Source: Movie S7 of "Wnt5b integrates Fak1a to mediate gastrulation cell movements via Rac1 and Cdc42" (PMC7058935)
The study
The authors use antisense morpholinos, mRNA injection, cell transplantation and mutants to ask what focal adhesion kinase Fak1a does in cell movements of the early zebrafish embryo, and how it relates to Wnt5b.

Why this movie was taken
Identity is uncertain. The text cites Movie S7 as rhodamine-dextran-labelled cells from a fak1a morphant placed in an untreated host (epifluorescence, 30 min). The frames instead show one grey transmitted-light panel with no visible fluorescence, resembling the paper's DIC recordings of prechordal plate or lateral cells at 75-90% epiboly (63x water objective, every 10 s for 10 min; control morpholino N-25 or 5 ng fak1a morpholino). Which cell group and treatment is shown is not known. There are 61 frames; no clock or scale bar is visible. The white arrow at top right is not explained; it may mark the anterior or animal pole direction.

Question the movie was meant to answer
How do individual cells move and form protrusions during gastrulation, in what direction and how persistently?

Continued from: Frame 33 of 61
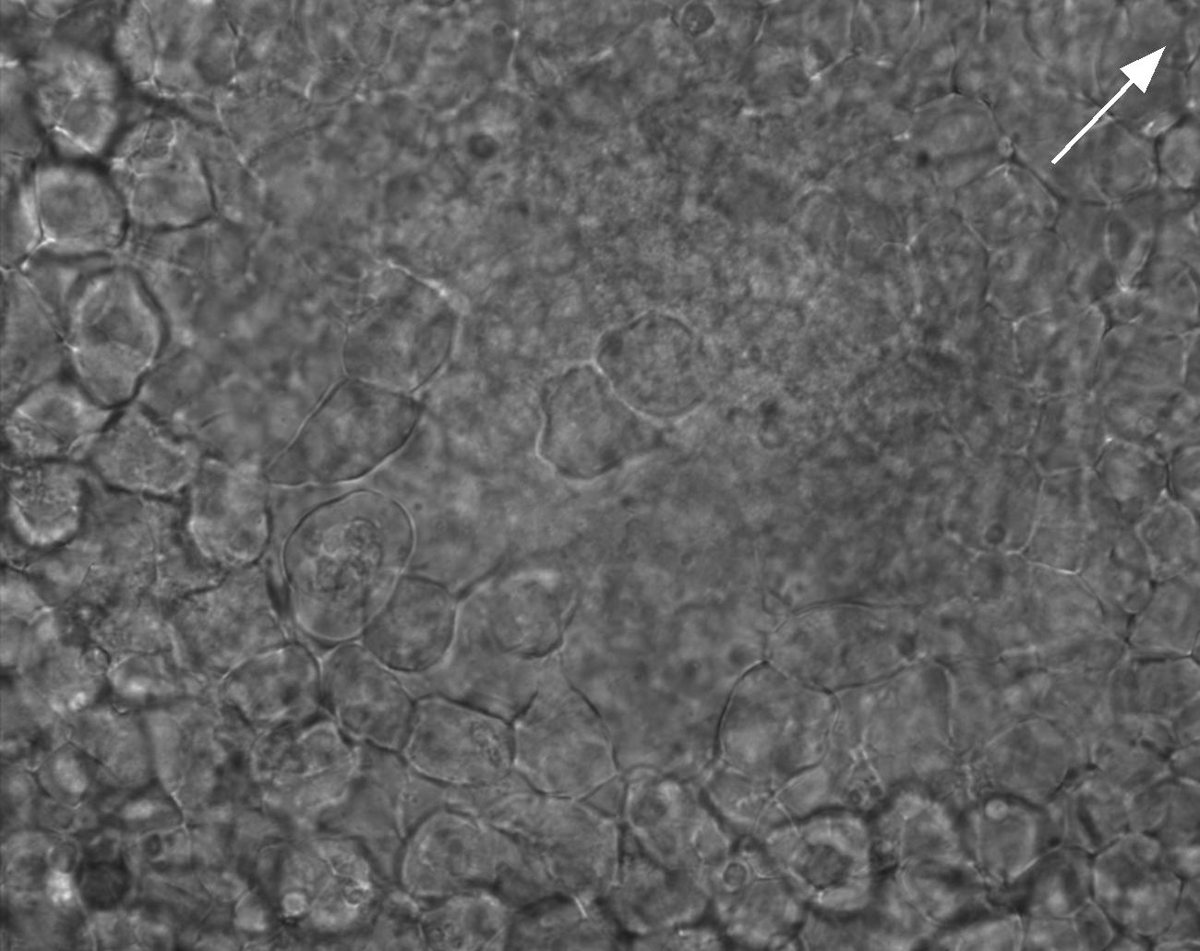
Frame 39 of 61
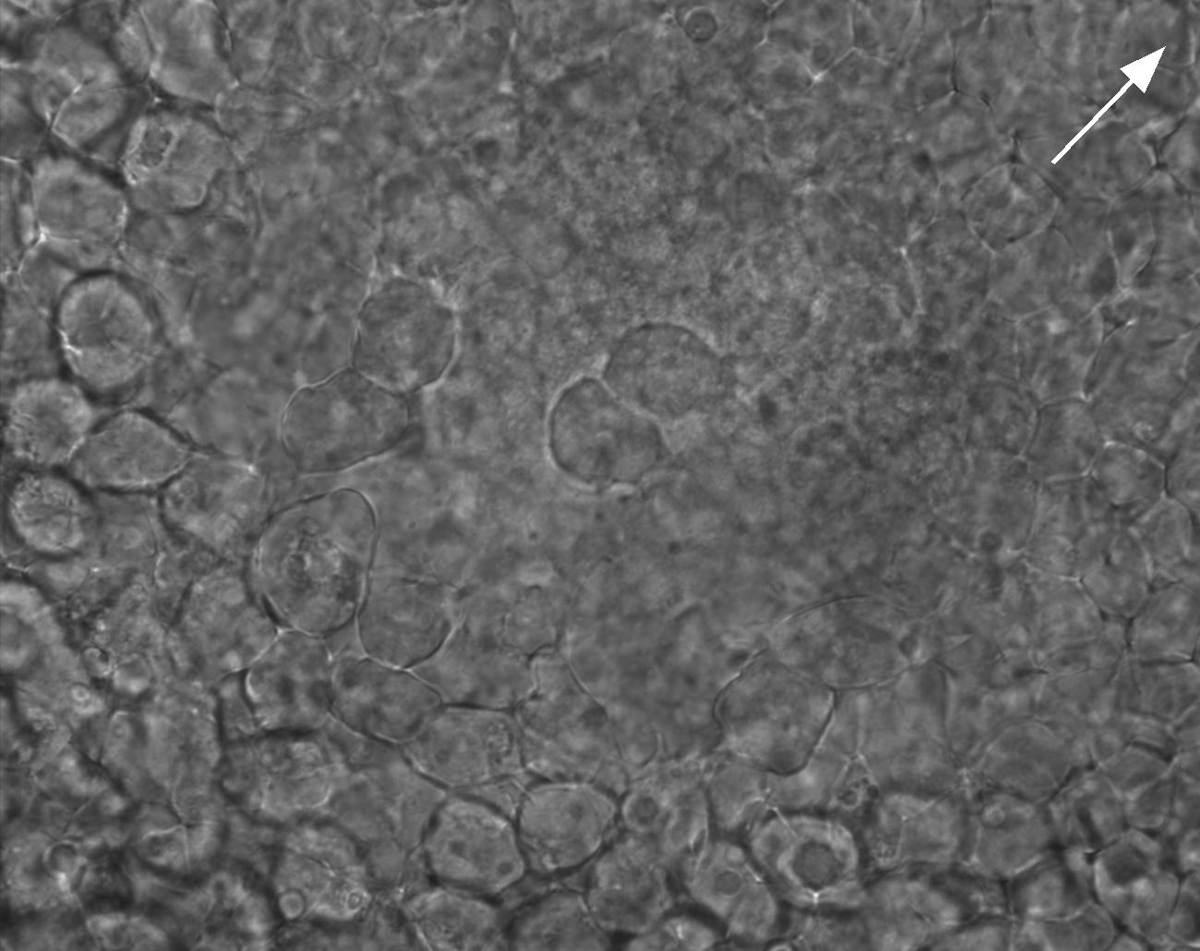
Several loose cells now let go and round up, so the tension of the last interval is not converted into travel there. In the second joined pair, the rear cell's tail to the margin disappears and its rear becomes blunt, consistent with release of a rear adhesion followed by contraction. The front cell briefly raises one or two thin spikes, probably filopodia, pointing aside from the arrow; they fade as it rounds, without advancing the body. The two stay joined.

The granular cell's core first sits toward its forward end, with clear cytoplasm behind, then a clear dome swells on the forward side. The whole cell nevertheless ends about a fifth of a cell width back from the arrow, further evidence that blebbing does not drive it forward.

Its tapered neighbour loses the thin process to the small cell, rounds, then regrows a blunt corner, so that link was transient; the small cell itself fades, probably from focus. The leading pair gains little as its follower rounds against the front cell. The exception is the pair near the rear margin: the angular cell draws up its rear and moves about a fifth of its width along the arrow behind the tapered cell, so here rear retraction does give travel.

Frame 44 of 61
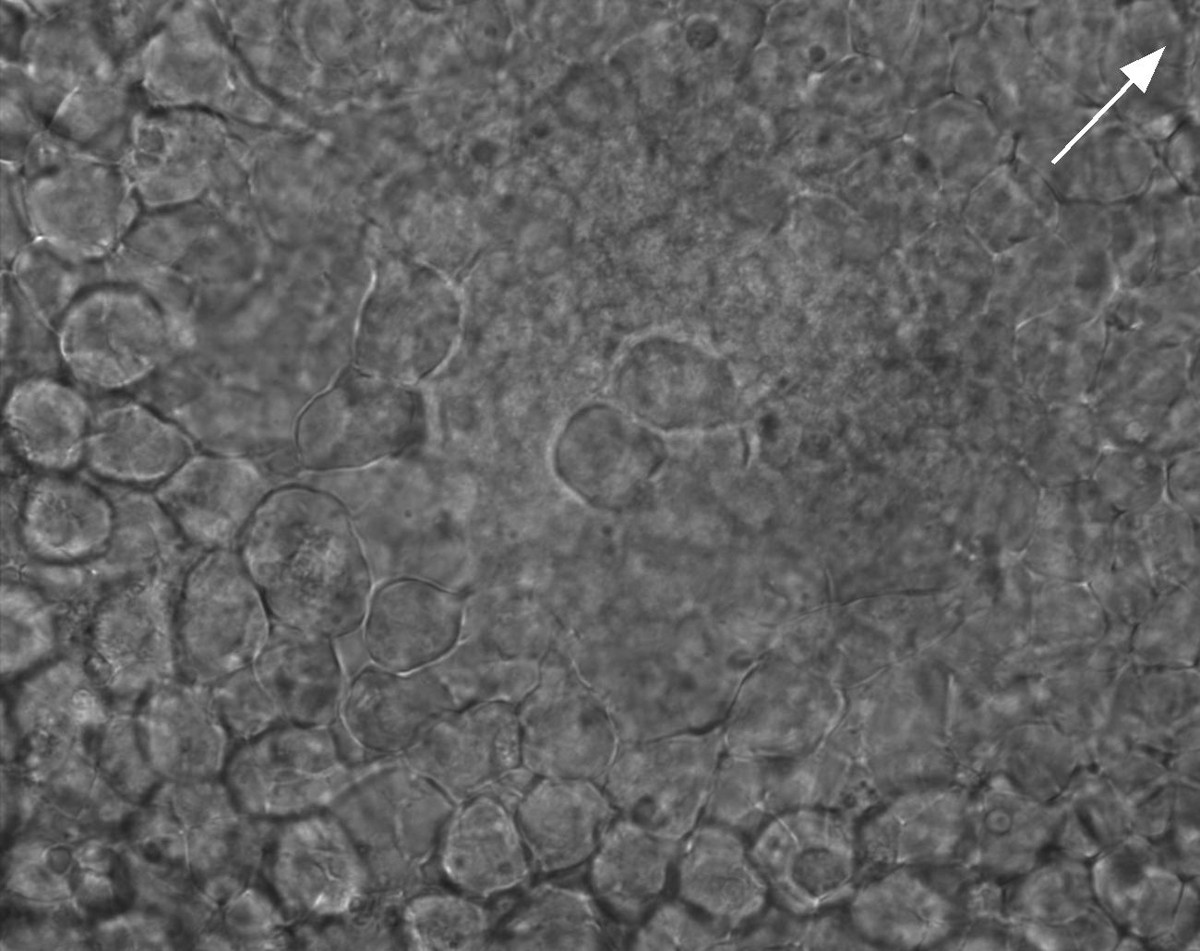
Most loose cells re-extend processes sideways to the arrow without their bodies following; the exception is the pair near the rear margin. There, the front cell draws its broad front into a long point aimed more nearly along the arrow, its body moves up, and the angular cell stays attached behind. This is the best match so far between protrusion direction and travel, consistent with actin-driven crawling.

The leading pair loosens: its front cell flattens into an oval across the arrow and a thin curved edge appears on its flank, perhaps a lamella seeking new grip. Meanwhile the follower rounds and drops back slightly, so their contact narrows. The pair's cohesion therefore seems adjustable.

In the second joined pair, the front cell lengthens and sharpens two forward corners into fine processes, suggesting that its earlier rounding was a pause between protrusive bouts. Its partner stays attached and moves up only slightly.

The granular cell absorbs its dome, reshapes through brief bulges and ends as a smooth oval, with granules near the centre and no gain along the arrow. Its rounded neighbour keeps one short pointed corner, while the small single cell is almost lost, probably from focus.

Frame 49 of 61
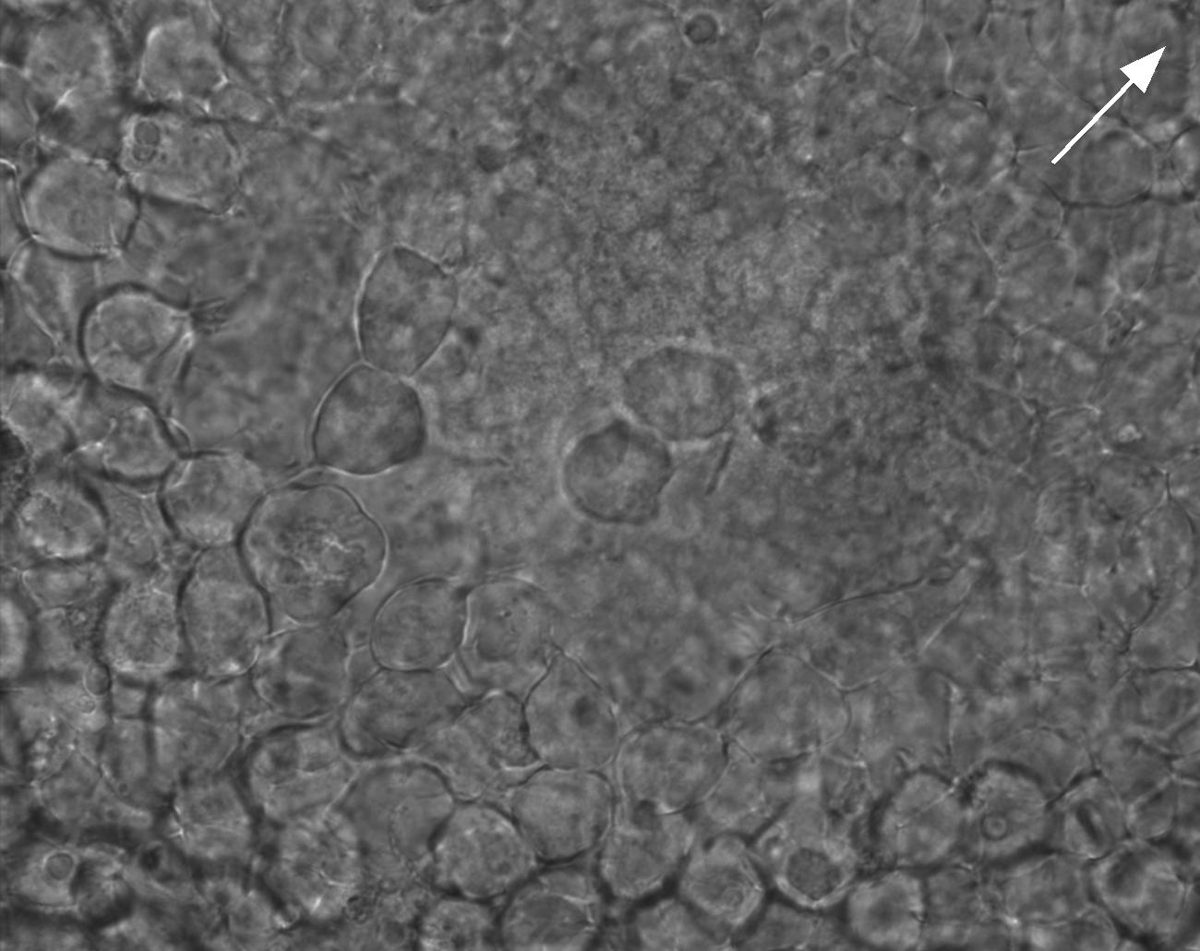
The loose cells mostly retract and round up again, while one cell at the rear margin becomes the most protrusive. This cell advances by about a quarter of its width and ends with a tuft of fine parallel spikes on its front flank, pointing obliquely to the arrow. They look like actin-bundled filopodia, and here body and protrusion move broadly the same way. The tapered cell near the rear margin does not round up either: its point stays extended and lengthens further along the arrow, with the angular cell held against its rear.

In the second joined pair, the front cell loses its corner processes and narrows to an oval. Its partner draws in its rear and becomes compact, so their contact shrinks but holds. The leading pair slips slightly back from the arrow, so its thin flank edge, now straighter, has not provided a forward pull.

In the granular cell, clear cytoplasm collects at the rear, then a forward dome swells and merges into a rounder outline, with little net gain. The small single cell probably reappears, pressed against the granular cell's neighbour, supporting its earlier loss from focus.

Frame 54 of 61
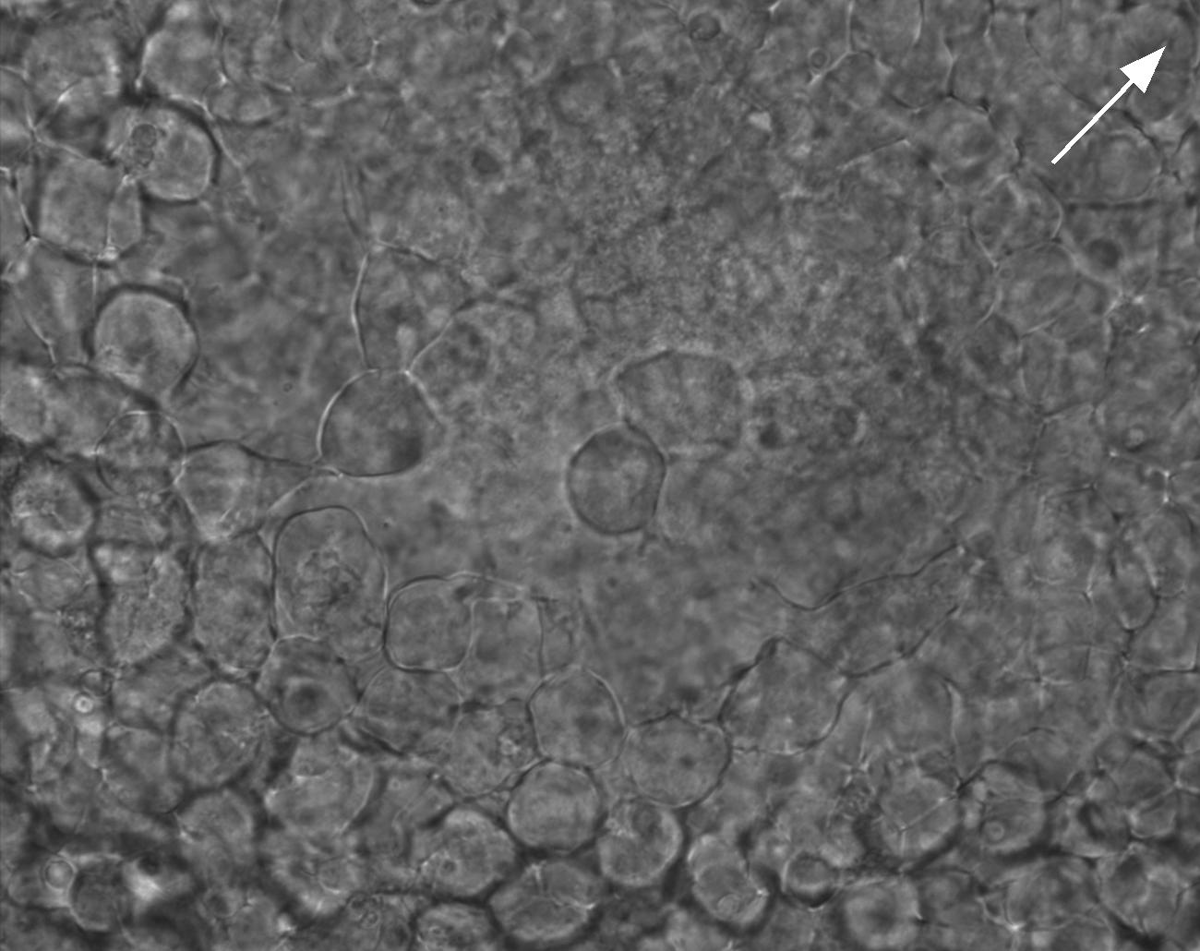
The margin cells re-establish contact with the second joined pair. One margin cell, rounded before, stretches into a long taper whose two thin edges converge on the rear of the pair, while its body moves up only slightly. This is probably an actin-driven protrusion gripping a neighbour, restoring the sort of link lost earlier, though the granular cell's withdrawal may also have exposed it. The pair's rear cell barely moves, so it is not visibly pulled back. Its partner flattens and angles out, with fine processes on different flanks and fainter edges, so its spreading has no single direction. A small rounded body appears beside it, perhaps another cell coming into focus.

The margin cell with the filopodial tuft gathers it into one point, loses it and rounds up, advancing little further; its directed bout was brief.

The granular cell broadens, then narrows into an oval, shifting mostly sideways to the arrow and pressing against its neighbour. The leading pair loses its thin flank edge and the follower slips slightly back, so neither gains ground. The tapered and angular cells near the rear margin stay joined and creep slightly along the arrow.

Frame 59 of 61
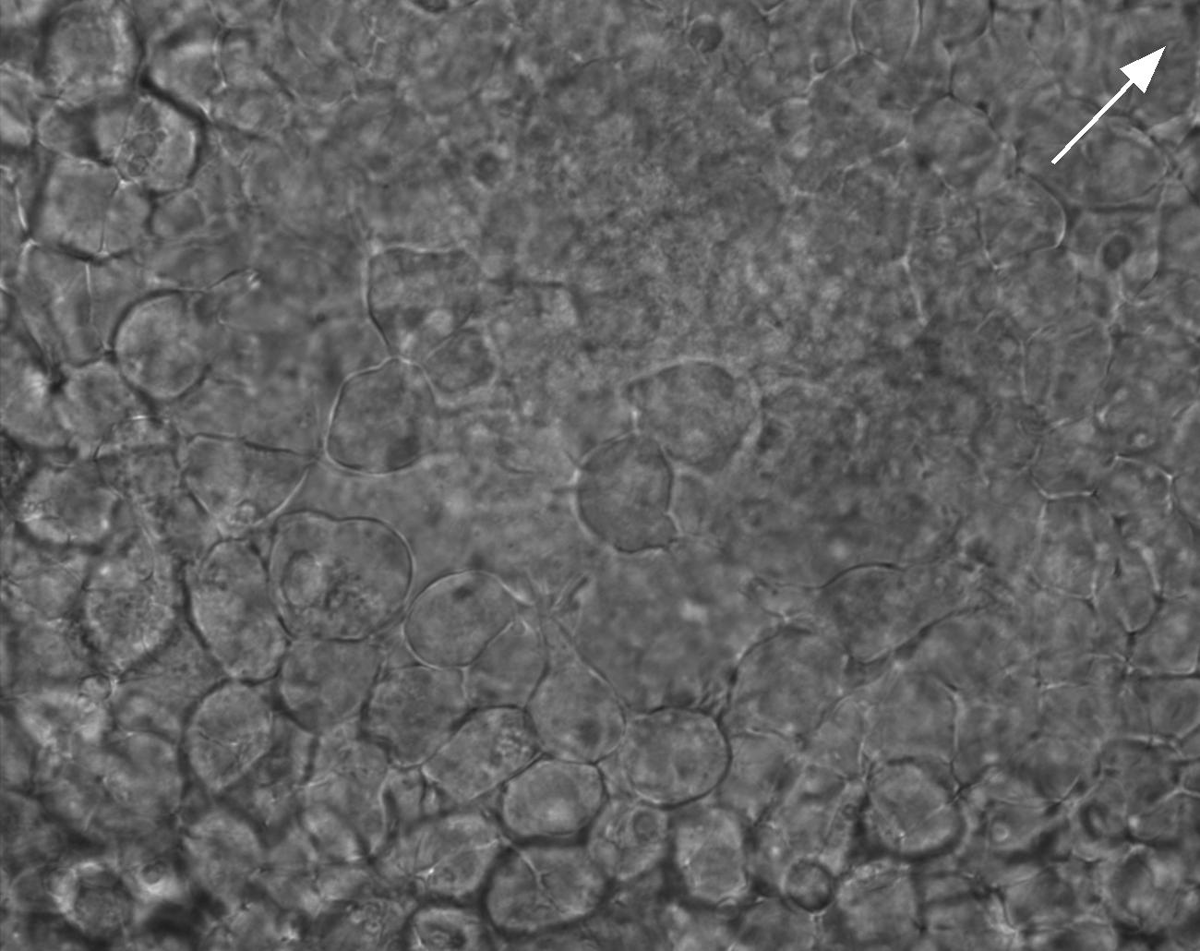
The granular cell goes through another bleb cycle as its neighbour moves away. It first narrows into an oval, then a clear lobe bursts from its flank within about a frame, with a notch at its base and the granules left behind, and merges into a broader outline. The adjacent cell shifts aside as the lobe expands, so bleb pressure may push it; but that cell had already reached a long thin process in the same direction before the lobe appeared, so its own traction could account for the shift.

The margin cell's taper keeps its contact with the second joined pair and widens into a wedge, so this is a sustained link rather than a brief probe. The pair's rear cell narrows without being drawn back.

Near the rear margin, the cell that lost its filopodial tuft grows a new slender process broadly toward the arrow and its body follows slightly, suggesting a new actin-driven bout. A fan of thin spikes also rises where the granular cell's neighbour meets the margin cells. The tapered cell and its angular follower keep inching along the arrow. The leading pair slips sideways and slightly back; its follower holds a pointed corner on its flank, broadly on the side toward which it is slipping, so this is more likely a protrusion than a trailing adhesion.

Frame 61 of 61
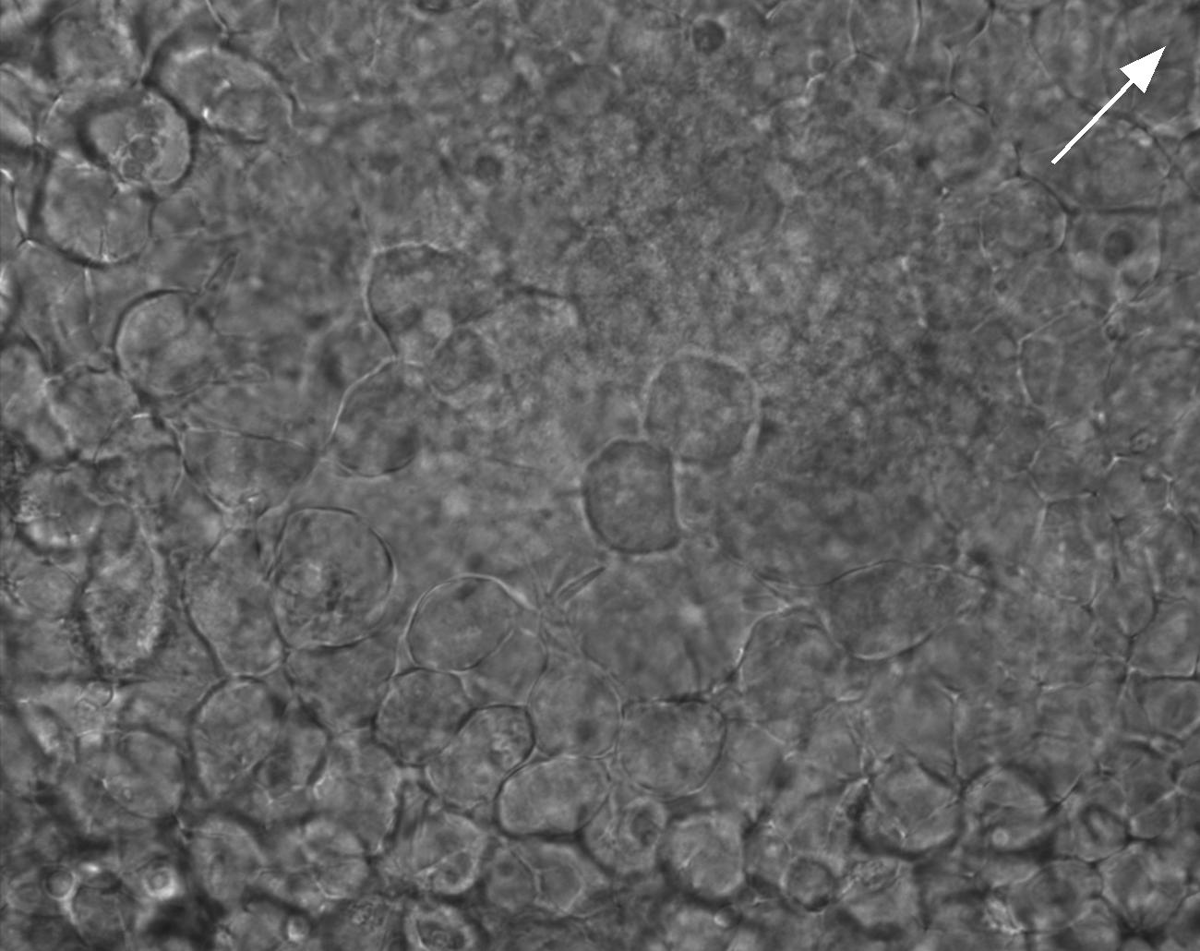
Most loose cells end as they began, remodelling their surfaces much faster than they travel. The granular cell completes its bleb cycle: the notch disappears, the two lobes merge and the outline draws in to a smooth oval. Its far flank recedes without any forward gain, consistent with actomyosin rebuilding under the bleb and contracting.

The leading pair's follower loses its pointed flank corner and becomes a rounded block, while the front cell narrows. Both shift only slightly toward the arrow, so losing the corner yields little travel.

The rounded margin cell's slender process shortens and swings to a new angle. In the fan of thin spikes beside the granular cell's neighbour, one spike lengthens obliquely toward the arrow. At the crowded rear, a smooth oval outline sharpens beside clustered cells, either a large bleb or a cell entering focus.

Overall, protrusions are abundant and usually short-lived, but one pair stands out. The tapered cell near the rear margin, now a broad oval, lies about one cell width further along the arrow than at the start, and its angular follower has gained nearly as much since it became distinct. The embryo therefore still supports directed crawling. Without the treatment or a control, neither this nor the stalling of other cells can be attributed to Fak1a.

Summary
In this gastrulating embryo, loosely attached cells, probably mesendodermal, mostly reshape their surfaces much faster than they travel, but a few crawl steadily. Times assume the described 10 s interval. From 0 to about 3 min (frames 1-18), the leading pair crawls stepwise, its follower closing gaps, an isolated cell draws out a long taper, and a large round cell at the rear margin probably divides. From about 3 to 5 min (frames 18-33), cells form thin links and shorten behind held contacts. The leading pair has then gained over half a cell width along the arrow, and the tapered cell opens a broad front and begins to advance with an angular cell held against its rear. From about 5 to 8 min (frames 33-49), many links release and cells round up, and the leading pair drifts sideways; a little of its slip back is shared with the surrounding sheet. The tapered cell re-points along the arrow and keeps going. From 8 to 10 min, margin cells renew contacts. The granular cell blebs throughout and ends slightly back from the arrow. The second pair stays joined and gains about half a cell width. The tapered cell ends about one cell width further along the arrow, and its angular follower gains about nine-tenths of one from frame 18.

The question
The movie answers this partly. Cells form smooth, granule-free blebs (granular cell, frames 8, 18, 59; more briefly the small round cell, frames 21-22), tapers (isolated cell, frame 18; margin cell, frames 54-59) and filopodia-like spikes (margin cell, frame 49; fan of spikes, frames 59-61). Protrusions point in many directions and usually last a few frames to a few tens of frames. Bodies follow only sometimes. The tapered cell and its angular follower are the most persistent along the arrow, and the tapered cell advances best after its protrusion turns that way. The leading pair is persistent but oblique up to about frame 33, then turns sideways; the second pair makes a slower net advance. A companion recording in the same format (Movie S8) shows a compact group with a continuous edge instead of scattered cells, but its treatment and region are also unlabelled here, so it cannot serve as a control. Without the arrow's meaning, a scale, cell identity or treatment, neither absolute speed nor any role of Fak1a or Wnt5b can be judged.

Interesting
1. One large granular cell blebs through all 61 frames, about 10 min, without a forward run. In lateral mesendoderm progenitors, runs with directed actin-rich protrusions, averaging about 5 min, alternate with bleb-rich tumbles of about 3 min (PMC5010735), and extra blebbing lowers directional persistence (PMC2994655). This cell could be in an unusually long tumble, poorly anchored, stressed, or a primordial germ cell, since those protrude mainly by blebs (PMC8260996). The blebbing is fairly certain; the identity is a guess. A germ-cell reporter, a death marker and Lifeact imaging would separate these options.

2. The largest advances along the arrow are made by cells in contact: the tapered cell with its angular follower, and the two other pairs. Contacts may help coordinate stepping, though the sample is tiny and no lone cell stays in focus long enough for a fair comparison. Compare speed and persistence of single and paired cells, then reduce E-cadherin mosaically or separate pairs by laser.

3. In the second pair, the rear cell changes from a waisted shape to a spindle while its tail is held (frames 28-33), then loses the tail by frame 39. This could be contraction against a load-bearing contact followed by release; confidence is moderate for shape, low for force. When the granular cell's lobe expands (frame 58), its neighbour also shifts, but that neighbour had already extended a process the same way, so push and pull cannot be told apart. Cutting the tail and measuring recoil, with myosin and adhesion reporters, in control and fak1a morphants, would test the first; ablating the bleb or the process would test the second.

